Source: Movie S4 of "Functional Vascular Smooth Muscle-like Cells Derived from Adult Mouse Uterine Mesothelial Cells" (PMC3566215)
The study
The authors detach the outermost mesothelial cells from adult mouse uterine cords with trypsin, culture them in a smooth muscle differentiation medium (serum, EGF, hydrocortisone), and test which markers and functional properties the cells have afterwards.

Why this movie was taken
It is one of a series testing vasoactive stimuli, here 60 mM KCl (high potassium). Cells cultured for 15 days in the medium were aggregated into spheroids (average 200–300 µm), pooled at the centre of a well and left for 24 hours to spread partially into a multilayered culture. Single-panel phase contrast, no fluorescent marker, inverted microscope with the working area at about 37°C. The methods give one image every 20 s for 20 min, with the stimulus added after 5 min of recording; the addition may not be marked in the frames. The printed clock runs from 0 to 19 min. Scale bar 200 µm. Individual structures are not labelled.

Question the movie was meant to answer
Does the multilayered culture change in shape, size or position after high potassium is added, and if so when, where and how much?

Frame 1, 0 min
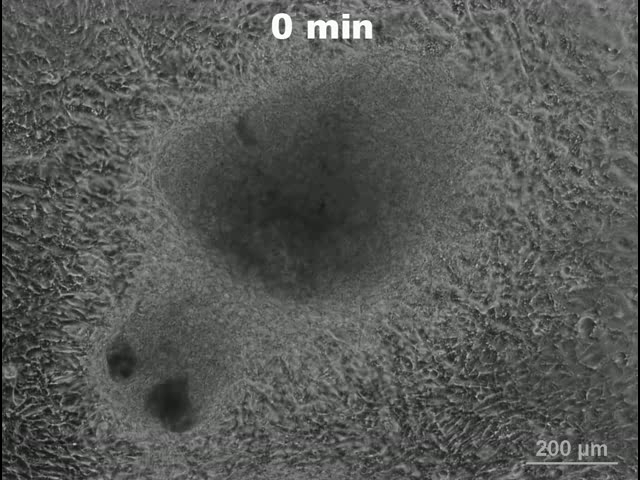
Mesothelial cells that once lined the uterus have been cultured toward a smooth muscle fate, packed into spheroids and allowed to spread for a day, so the tissue now grades from thick mound to thin sheet. In the large mound the cells are stacked so deeply that they block the light, giving a dark core roughly 400–450 µm across. Its paler flanks thin into a carpet of elongated cells, many lying in locally aligned streams. A smaller mound beside it carries two compact dark clumps, probably aggregates that have not yet flattened, and seems joined to the large one by a multilayered bridge.

In mature smooth muscle, 60 mM potassium depolarises the membrane without needing a receptor. Voltage-gated calcium channels open, calcium–calmodulin activates myosin light chain kinase, and actomyosin shortens the cell. The experiment asks whether these cells have acquired that coupling. If they have, and they are linked to one another and to the matrix, many small contractions should add up to visible shortening or displacement of the mounds.

The culture is now in its pre-stimulus baseline. It is continuous and attached, with no obvious tears or retracted edges, but a single frame cannot show resting tension or spontaneous movement. The dark clumps and the core's margin will serve as natural landmarks.

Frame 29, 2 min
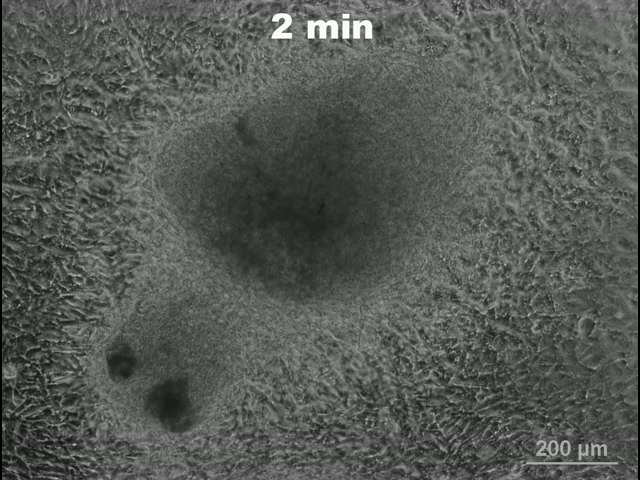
The culture is holding still, with its internal pull apparently balanced by its attachments to the dish and to neighbouring cells. Over these two minutes before potassium, the core's margin, the two dark clumps and the bridge between the mounds keep their positions and spacing, and the elongated cells around the large mound stay in place. Flecks within the core look slightly crisper, but without any shift of its outline this is more likely a small focus change than thinning of the tissue.

Stillness does not mean the cells are relaxed, because steady actomyosin tension would look the same. It does argue against large, coordinated spontaneous contractions, such as uterine muscle often generates, although brief twitches could fall between images taken 20 s apart. Spreading and crawling are probably too slow to show in two minutes, so a rapid displacement after stimulation would stand out against this baseline.

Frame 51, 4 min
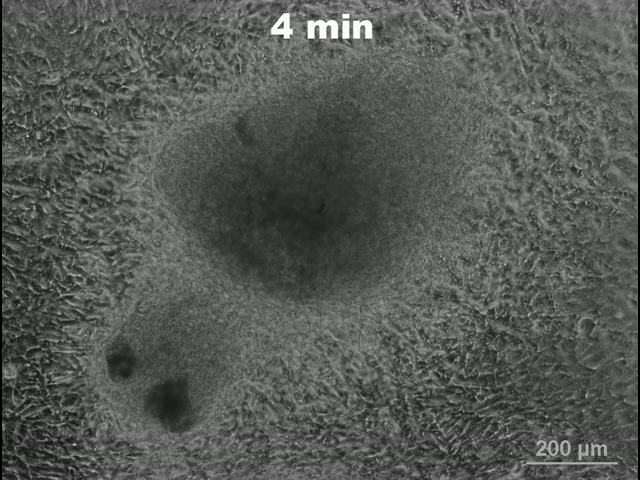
The culture remains in mechanical balance through the last baseline minutes before potassium is due. The large core, the two compact clumps and the bridge between the mounds keep their outlines and spacing. In the thinner sheet beside the large mound, the elongated cells and the broader, flatter cells farther out also stay in place, along with a rounded body among them. No region shortens, and no edge pulls away.

With four minutes of stillness, any spontaneous contraction is either absent, too small to shift these landmarks, or too brief for this sampling. The cells are probably carrying steady tension through stress fibres and adhesions, as cultured cells of this kind commonly do, but phase contrast cannot measure it. The baseline also shows no steady drift or spreading large enough to mimic a contraction, so a sustained inward movement after potassium would be a new behaviour, although fluid addition itself could briefly disturb the dish.

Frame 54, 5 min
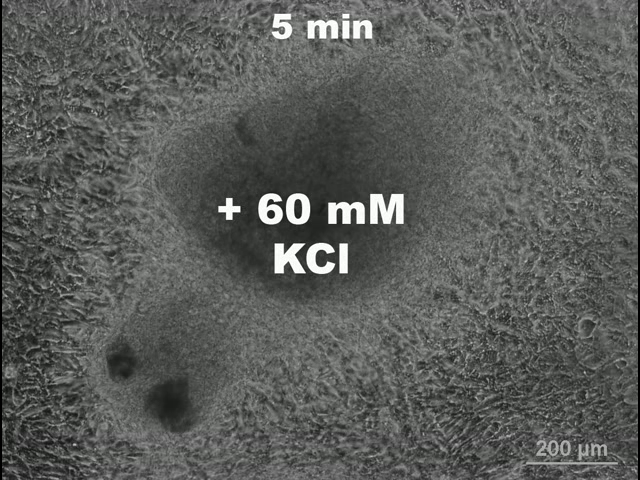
The culture is now being challenged with high potassium but has not yet shortened. The core's uncovered margin, the flank patch, the two compact clumps and the elongated cells of the thin sheet shift together by less than half a micrometre, with no convergence toward the mound. The optics have already begun to change: smooth cell outlines in the thin sheet give way to a finer, granular texture, and small bodies there gain sharper rims. This could be a focus shift as fluid arrives or a first change in cell surface or height; the label hides the core's centre.

Raising outside potassium to 60 mM should shift the potassium equilibrium potential from roughly −85 to about −20 mV, so cells with a strong resting potassium conductance would depolarise. Surface cells would meet the ion first; it probably reaches deeper layers within seconds to minutes, depending on mixing. The stillness does not count against contractility, because this image falls at or just after addition.

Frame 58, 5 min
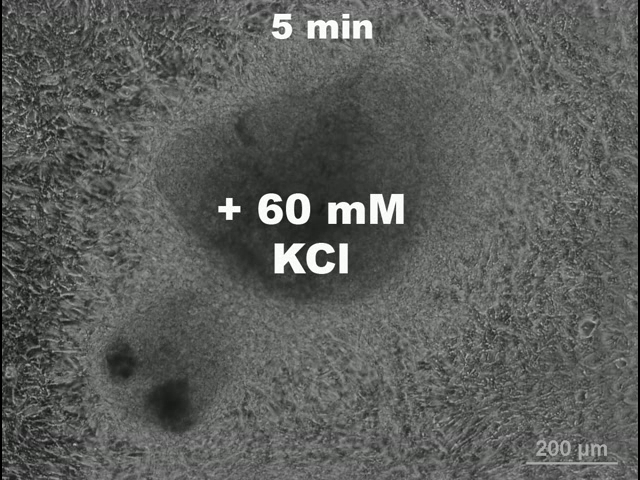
The potassium solution has now reached the culture, and any shortening is only at the edge of detection, with the outer sheet perhaps half a micrometre closer to the large mound. About 20 s after the label appeared, the optics change across the whole field: the thin sheet loses roughly a fifth of its fine contrast, the core's lower margin sharpens and its far flank pales. Added fluid that alters the focus is a simple explanation. However, additions in several companion movies of this series produced no comparable change, so a larger added volume or a real change in cell height is also possible.

The two compact clumps, the flank patch and the core's margin beside the bridge stay within about a micrometre or two of their positions. The rounded body in the thin sheet looks smaller and more angular with a brighter rim. It could be losing water if the KCl was added without osmotic compensation, or contracting, but the focus change could produce the same look. Depolarisation and calcium entry may be starting, unseen here.

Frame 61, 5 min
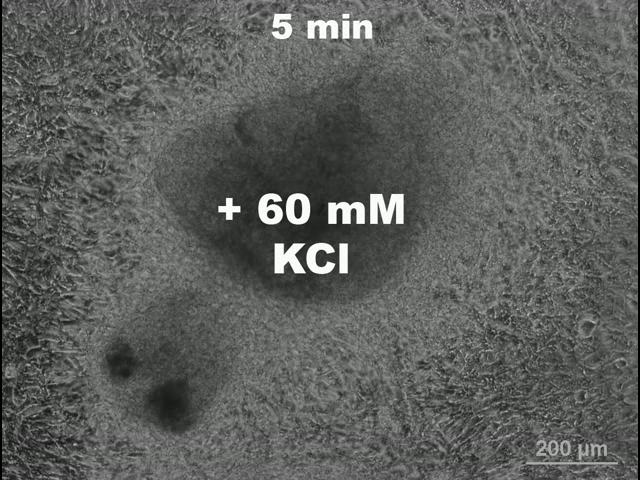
The culture has begun to draw inward about 40 s after the label appeared. The shift is too small to catch by eye in one image: the sheet holding the angular body moves about 1.4 µm toward the large mound and the sheet beyond the compact clumps nearly 1 µm the opposite way, a linear shortening of little more than 0.1%. Opposing movements on the two sides point to tissue convergence and not to a bumped dish. The sheet also regains some contrast, so part of this early step could still be optical.

In intact smooth muscle, potassium-evoked force usually begins within seconds. A start within the first minute is therefore compatible with depolarisation opening calcium channels and activating myosin, although no calcium or voltage signal is recorded. Water loss in hyperosmotic KCl could also shrink cells this quickly. The formerly rounded body remains small and angular even as its neighbours sharpen, which leaves water loss or local contraction possible, but one body cannot represent the tissue.

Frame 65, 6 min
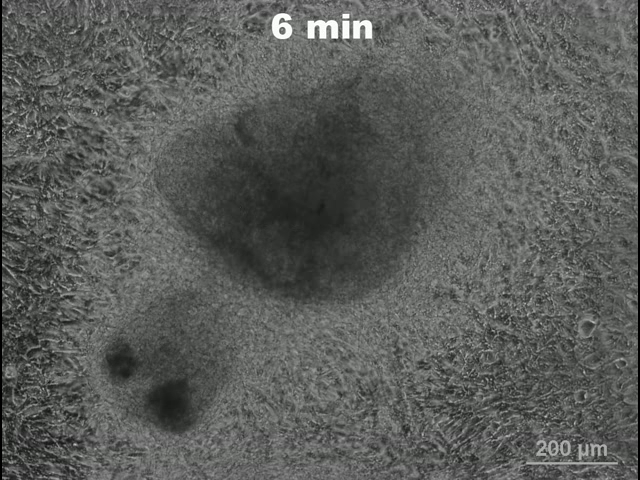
The culture is contracting slowly about a minute into high potassium. Cells in the thin sheet on opposite sides of the large mound have come about 2.7 µm closer across roughly 1 mm, a linear shortening near 0.2%. The cells move toward the core from several directions, while the core's centre hardly moves. Cells pulling on their neighbours would produce this pattern, whereas a shifted dish would carry everything one way. With the label gone, the core shows a mottled texture and a small dark fleck near its centre, in the place it held before addition.

The mounds' margins look darker and sharper than before potassium. This may be focus, or the mounds may be slightly thicker as the tissue gathers, but phase contrast cannot separate these.

The absence of a quick, large pull argues against the brisk, phasic response of intact uterine muscle. A slower, tonic contraction fits better: contracting cells must stretch compliant neighbours and work against adhesions before the whole culture shortens.

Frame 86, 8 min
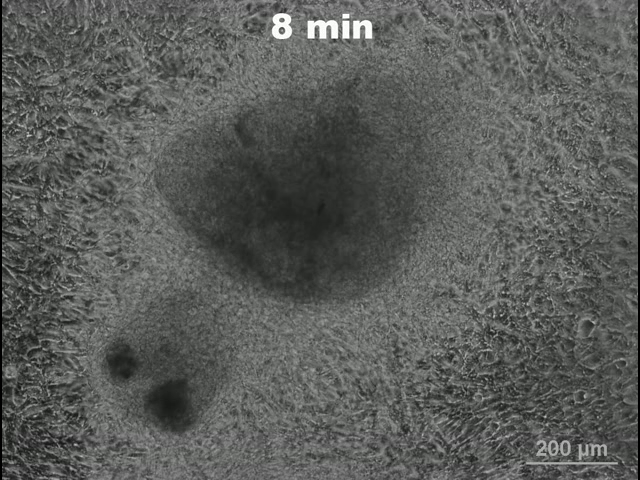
The culture keeps shortening about three minutes into high potassium. The sheet holding the angular body has now moved about 4 µm toward the large mound, while the sheet beyond the compact clumps has moved about 1 µm the other way. Linear shortening across the field is near 0.4%, twice that of two minutes earlier. The convergence centres on the large mound, where the fleck barely moves, so the mass of stacked cells probably acts as the anchor toward which the surrounding sheet is drawn.

The movement has continued well after the abrupt optical change, and the sheet is regaining contrast meanwhile, so focus alone no longer explains it. Fast water loss in hyperosmotic KCl would also be expected to slow by now, although a contribution is not excluded. Sustained depolarisation with continued calcium entry is a plausible drive: in mouse aorta, high potassium evokes a fast component followed by a slow, tonic one maintained by L-type calcium channels that do not fully inactivate (PMC3499395).

In the sheet, the angular body lengthens again toward its earlier size.

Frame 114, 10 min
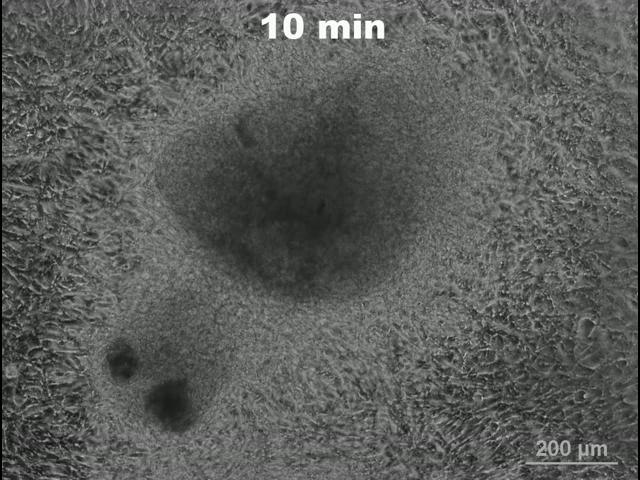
The contraction is still progressing about five minutes into high potassium. Sheet cells on opposite sides of the large mound have converged by about 7 µm over roughly 1 mm, a linear shortening near 0.6%, and cells above the mound have also moved nearly 3 µm toward it. The smaller compact clump has joined the movement, shifting about 2 µm in the direction of the larger mound. The displacement grows with distance from the core's centre, as expected if many cells across the culture each shorten a little and the movements add up.

Meanwhile the mounds' sharpened edges soften back toward their earlier look. The optical change and the inward movement are therefore running in opposite directions, which makes it unlikely that focus is imitating contraction.

The pace, about 0.1% per minute, resembles a tonic response more than a twitch. Slow force development against adhesions would produce it, and calcium sensitisation through Rho kinase, which depolarisation can also recruit in arterial smooth muscle (PMC11959149), may contribute. Neither is reported here.

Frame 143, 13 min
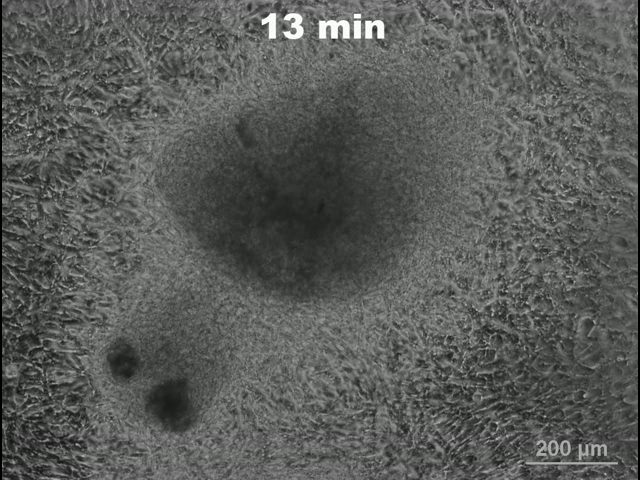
The culture continues to shorten about eight minutes into high potassium, now as a clear tonic contraction. Thin-sheet cells on opposite sides of the large mound have converged by nearly 10 µm over roughly 1 mm, a linear shortening close to 0.9%. The mound itself is included: the fleck and the flank patch are about 4 µm closer than before potassium, close to 2% over their spacing. The smaller compact clump has moved about 4 µm in the direction of the larger mound.

No gaps open between sheet cells and neighbours travel together, so cell contacts hold and transmit the pull. The absence of widespread rounding or detachment argues against the sheet simply peeling or being damaged by potassium.

Most of the sheet's contrast has returned while the inward movement has kept growing, so shrinkage by early water loss is a weaker explanation than actomyosin shortening, though not excluded. A sustained response suggests that some calcium entry or myosin sensitisation persists under steady depolarisation, which the movie does not measure.

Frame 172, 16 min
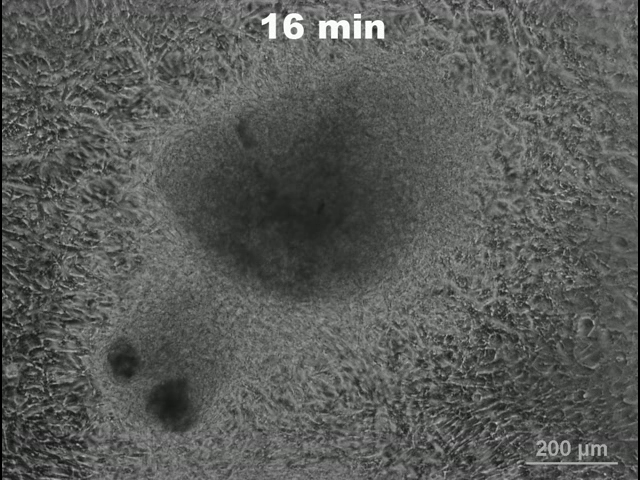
The contraction continues but is slowing about eleven minutes into high potassium. Opposite sides of the thin sheet have converged by about 11 µm, a linear shortening near 1%; the last three minutes added only about 0.1%, roughly half the earlier pace. The fleck and flank patch are now about 5 µm closer than before potassium, and the smaller compact clump has moved more than 5 µm in the direction of the larger mound.

Slowing without reversal is what would be expected as cells shorten against rising elastic resistance from stretched neighbours and firm adhesions. In isolated vascular smooth muscle cells, potassium transiently increases both stiffness and adhesion to fibronectin (PMC6305448), so the attachments themselves may resist more strongly. A decline in calcium entry as channels inactivate could also slow it.

The angular body's upper part has become rounder while it travels with the sheet. It may be recovering water or changing shape on its own, since nearby cells show no matching change.

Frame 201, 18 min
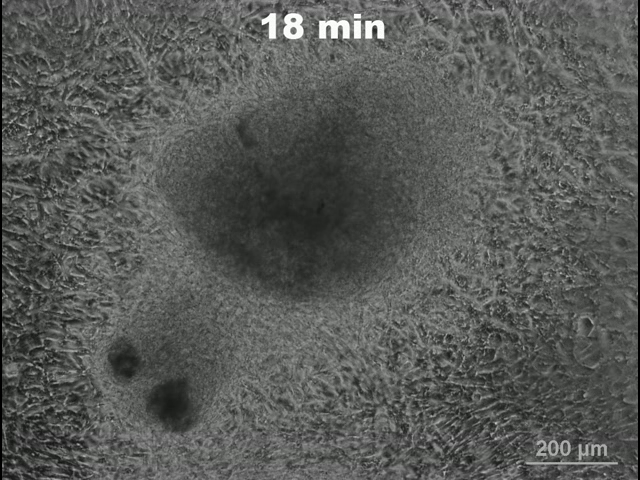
The culture remains contracted about thirteen minutes into high potassium and is approaching a plateau. Opposite sides of the thin sheet are about 12 µm closer than before stimulation, a linear shortening near 1.1%, but have gained less than a micrometre since 16 min. The fleck and flank patch stay 5–6 µm closer than at baseline, and the smaller compact clump has moved 6–7 µm in the direction of the larger mound. Nothing springs back outward, so tension is being held and not released.

A held plateau suggests a balance between myosin-driven shortening and the elastic pull of the sheet and its adhesions. In smooth muscle generally, slowly cycling cross-bridges can hold such tension cheaply, which may apply here.

The angular body becomes more faceted after its rounder phase, without neighbours following. It probably reflects one loosely held cell and not the tissue response.

Because potassium bypasses receptors, this shortening is compatible with working electromechanical coupling, but only a calcium-channel blocker would show that voltage-gated entry drives it.

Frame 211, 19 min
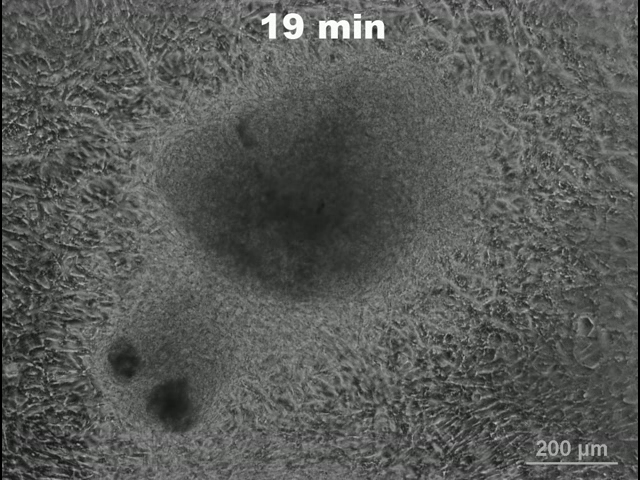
The culture ends the recording shortened, after about fourteen minutes of high potassium, and it has not relaxed. Over this last minute the inward movement nearly stops: the thin sheet on opposite sides of the large mound stays about 12 µm closer than before stimulation, a linear shortening of roughly 1%, and the fleck and flank patch remain about 6 µm, or nearly 3%, closer. Cells along the mound's thinning border keep their neighbours, so the pull has been borne without tearing contacts or adhesions.

The sheet moved farther on the side holding the angular body, about 8 µm against 4 µm on the opposite side. Uneven attachment or a thicker band of contracting cells could explain this asymmetry.

Depolarisation opening voltage-gated calcium channels and activating myosin is the most likely cause, given the timing and the sustained, inward course. The movie records neither voltage nor calcium, and a hyperosmotic effect of added KCl is not excluded, so the cells' contraction is shown more firmly than its trigger pathway.

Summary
Uterine mesothelial cells, cultured toward a smooth muscle fate and partly spread from spheroids, form two thick mounds joined to a thinner sheet of elongated cells. From 0 to 5 min the culture is mechanically still, with no spontaneous contraction. After KCl is added at 5 min the whole culture slowly contracts toward the large mound. Inward movement is detectable within about 40 s, reaches roughly 0.2% linear shortening at 6 min, 0.6% at 10 min and 0.9% at 13 min, then slows to a plateau near 1.1% by 18–19 min, without relaxation. Sheet cells travel inward with their neighbours and no gaps open, so cell contacts transmit the pull while adhesions resist it. A separate optical change, with a paler sheet and sharper mound margins, appears at 5 min and largely reverses by 13 min, while the contraction keeps growing. The likely mechanism is depolarisation, calcium entry through voltage-gated channels and actomyosin shortening; in mouse aorta high potassium likewise evokes a fast and then a slow, tonic component carried by L-type channels (PMC3499395). None of these steps is recorded here.

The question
Yes, the culture changes in size and position after high potassium. The thin sheet holding the angular body moves about 8 µm toward the large mound and the opposite sheet about 4 µm, so they end about 12 µm closer across roughly 1 mm. The core's fleck and flank patch close from about 216 to 210 µm, nearly 3%, and the smaller compact clump moves about 7 µm in the direction of the larger mound. The core's centre is the point of convergence. Before potassium the same landmarks show no shortening beyond about 0.02%. In companion movies, cultures given angiotensin II, or endothelin-1 with both receptors blocked, also stay within about 0.03%, while endothelin-1 alone gives a similar inward movement of about 0.6–0.7%. Fluid addition or drift therefore does not explain the response. Vertical contraction and force remain unmeasured.

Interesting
First, the contraction is slow and tonic, still developing over more than ten minutes, unlike the brisk phasic response of intact uterine muscle. Load from adhesions and stretched neighbours, or gradual myosin sensitisation, could set this pace. Confidence in the shortening is high, in its cause moderate. Nifedipine, a Rho kinase inhibitor and a calcium indicator would separate these.

Second, the optical change at 5 min is much larger than in the companion additions examined and recovers over about eight minutes, while the isolated body in the sheet shrinks and regrows over a similar time. Added volume and focus could explain it, but so could water loss and volume recovery if KCl was added without osmotic compensation. Confidence is low. An equal-osmolarity sodium control with Z-stacks would test this, and also whether shrinkage contributes to the shortening.

Third, the movement is uneven, about twice as far on one side as on the other. Regional differences in adhesion, cell alignment or thickness may decide how much shortening becomes visible. Confidence in the asymmetry is high, in its cause low. Traction force mapping would test it.

